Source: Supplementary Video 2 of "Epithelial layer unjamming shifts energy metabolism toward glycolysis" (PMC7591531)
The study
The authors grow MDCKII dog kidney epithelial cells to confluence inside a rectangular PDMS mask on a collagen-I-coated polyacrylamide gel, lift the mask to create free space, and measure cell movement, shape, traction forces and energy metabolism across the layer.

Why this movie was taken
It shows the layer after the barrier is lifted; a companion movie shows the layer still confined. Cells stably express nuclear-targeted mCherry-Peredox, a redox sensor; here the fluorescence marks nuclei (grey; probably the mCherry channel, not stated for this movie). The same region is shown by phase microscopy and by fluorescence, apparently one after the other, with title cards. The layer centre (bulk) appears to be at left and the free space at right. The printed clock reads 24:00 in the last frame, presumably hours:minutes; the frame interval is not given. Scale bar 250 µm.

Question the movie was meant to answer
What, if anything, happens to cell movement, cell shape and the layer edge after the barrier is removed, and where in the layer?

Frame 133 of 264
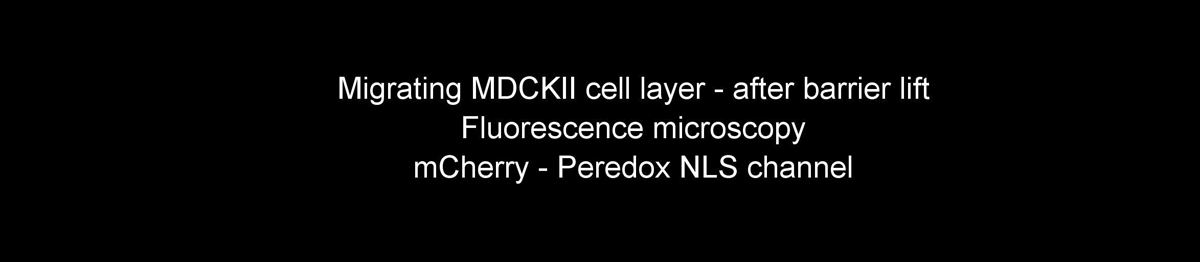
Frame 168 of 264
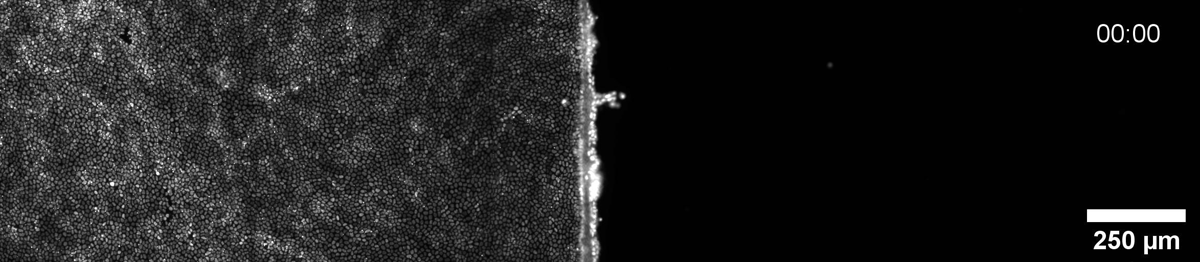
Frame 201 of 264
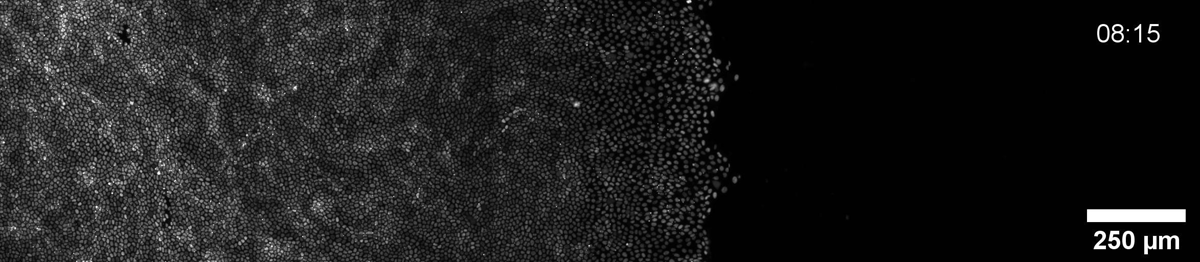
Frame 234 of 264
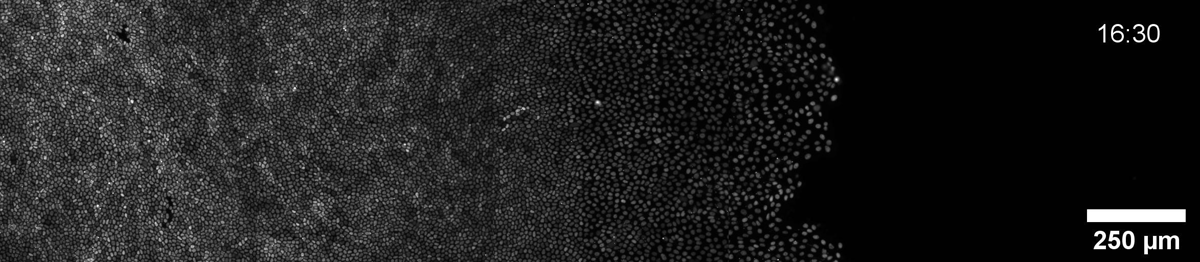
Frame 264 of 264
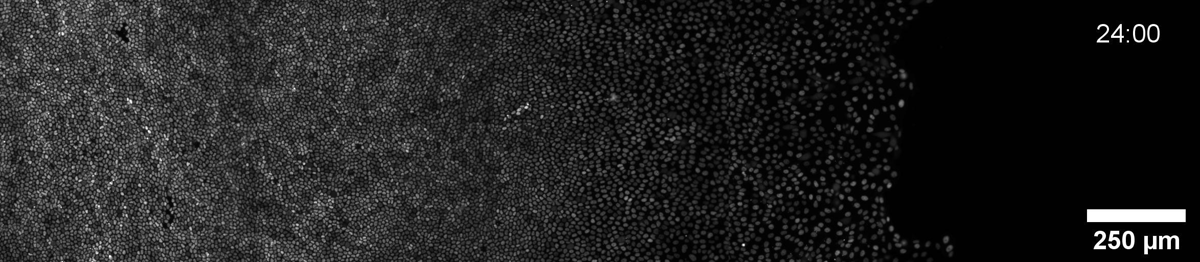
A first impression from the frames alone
The inner limit of outward movement stops early while the front keeps advancing. The notes' measurements put outward speeds above 2 µm/h at about 80 µm behind the original margin by 2–3 h and about 160 µm by 5–6 h. After that the limit does not move inward for about 18 h, although the front ends roughly 750 µm out. Work on other MDCK sheets commonly describes a backward-travelling wave of motion or strain, so a wave that stalls is worth explaining. Inference: crowded bulk cells may have a yield threshold, friction on collagen I may screen the pull, or division and unpacking near the front may relieve tension before it reaches the bulk.

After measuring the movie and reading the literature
Crowded cell sheet: the pull inward stops early
In one crowded sheet of kidney cells given free space, clear outward movement (over 2 µm/h) reached only about 130 µm behind the old edge by five hours and went no deeper, although the front travelled about 820 µm in a day.

In one crowded kidney-cell sheet, lifting the barrier sets the edge moving, and clear outward motion soon stops reaching deeper. The depth at which cells exceed 2 µm/h is 43 µm behind the old margin at 2 h, 133 µm at 5 h and 93-144 µm until 20 h, while the front goes from about 50 to 820 µm. In 6 of 6 bands this limit drifts slightly outward from 5 to 18 h; in 4 of 4 usable bands it moved inward before that. Two methods, both halves and phase images agree from 7 h, and an artificially deeper flow is recovered. The confined control shows no gradient.

The early spread is less certain than the stall: the first hour is noisy, the 1 µm/h limit has no significant early slope, and the bottom half lags the top at 3 h.

The limit is no wall. Speed falls smoothly, with a length of 83-97 µm between 6 and 16 h, but 67 µm at 4 h and up to 138 µm late. Cells starting 120-320 µm back creep 27 to 5 µm in 18 h (18-28 surviving tracks per bin), so slow recruitment of cells may continue. Drag against the substrate fits this better than a sharp yield threshold, but stress, friction and division were not measured: the cause is untested. Supply from the edge ridge and division may relieve the pull; nuclei outside the margin rise by about 1,350, a figure inflated by early undercounting.

After about 17 h fast motion is lost from the margin outward: margin speed falls from 7.6 to 2.1 µm/h, and by 23 h only cells beyond about 450 µm exceed 6 µm/h. The slow tail (0.5 µm/h) does not shrink. Imaging or medium effects remain possible.

The paper's text and movie legend stress a far-reaching retrograde wave. Its averaged speed maps place the inner boundary at nearly the same position at 4 and 24 h, supporting the stall by eye. Against it, the area map reaches roughly 100 µm deeper at 24 h, and the 24 h speed map does not show the late loss. Figs 3 and 4, metabolic, were not opened.

Density-dependent arrest (PMC5990758) and a moving edge decoupled from a quiescent core (PMC7498264) are known. What is left as new is a case: a short, stationary tail at the old margin of one very dense layer. Kymographs across starting densities, with traction and division, would decide.

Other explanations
1. Sharp yield threshold in jammed bulk (about 15%). For: dense, nearly motionless bulk. Against: smooth tail to the noise floor and creep of cells starting 120-320 µm back (27 to 5 µm in 18 h). A soft yield with creep is not excluded. Not testable here without stress.
2. Local supply relieves the pull (about 35% as contributor; overlaps with others). For: nuclei beyond the margin rise 320 to 1,666 (2-24 h), those inside stay 7,993-8,190; I estimate, from about 7 µm/h and 52 nuclei per 10^4 µm², that only about 450 crossed (inference). Against: the bright edge ridge is undercounted at the start, so the increase is inflated by an unknown amount; divisions were not scored.
3. Elastic gel strain (about 10%). Against: displacement keeps growing from 18 to 24 h. Gel beads are not in the movie.
4. Tracking, stitching or fixed-pattern artefact (under 3%): two imaging channels, two methods and a synthetic control agree.
5. Late shrinkage from medium or light exposure, or re-crowding: not excluded; density in the slowing zone is roughly steady, and a uniform decline would not spare the front. No control movie runs this long.

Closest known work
Nearest: PMC5990758 (Tlili 2018, opened in part). Same: MDCK strips after release; velocity depends on density and vanishes in the dense reservoir; arrest density about 10,000/mm² in dividing cells; waves not apparent near the reservoir; proliferation linked to jamming and slowing. Differs: fibronectin strips, mostly non-dividing cells, motion and waves over millimetres; no stationary limit at the original margin seen in what I read (its supplement was not available).
PMC7498264 (Heinrich 2020, opened at passages). Same: fast outward edge zone decoupled from a dense, almost quiescent core; flow penetration sqrt(viscosity/friction). Differs: penetration about 0.5-1 mm, measured from the moving edge, against about 90 µm at the old margin here.
PMC7235313 (Khataee 2020, opened at passages): model of a polarisation wave into the bulk.
PMC4831833, PMC13494834: abstracts only. Serra-Picamal 2012: through citation only.
Left as new: the short stationary tail at the old margin in one very dense layer, and its late loss of fast motion.

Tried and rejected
First correlation maps near the front lost tracking (values such as -16 µm/h), so front-zone speeds come from nuclear tracks only. First nuclear count undercounted dense bulk (about 33 per 10^4 µm²); replaced by upsampled detection (about 85). Tracks used the sparser detection, but correlation without detection agrees in the tail. Two scripts failed and were rerun. Withdrawn from my draft: that the tail length is constant throughout (only 6-16 h), that the whole moving zone shrinks late (only its fast part), and that all measures stop together (area in Fig. 2d does not).

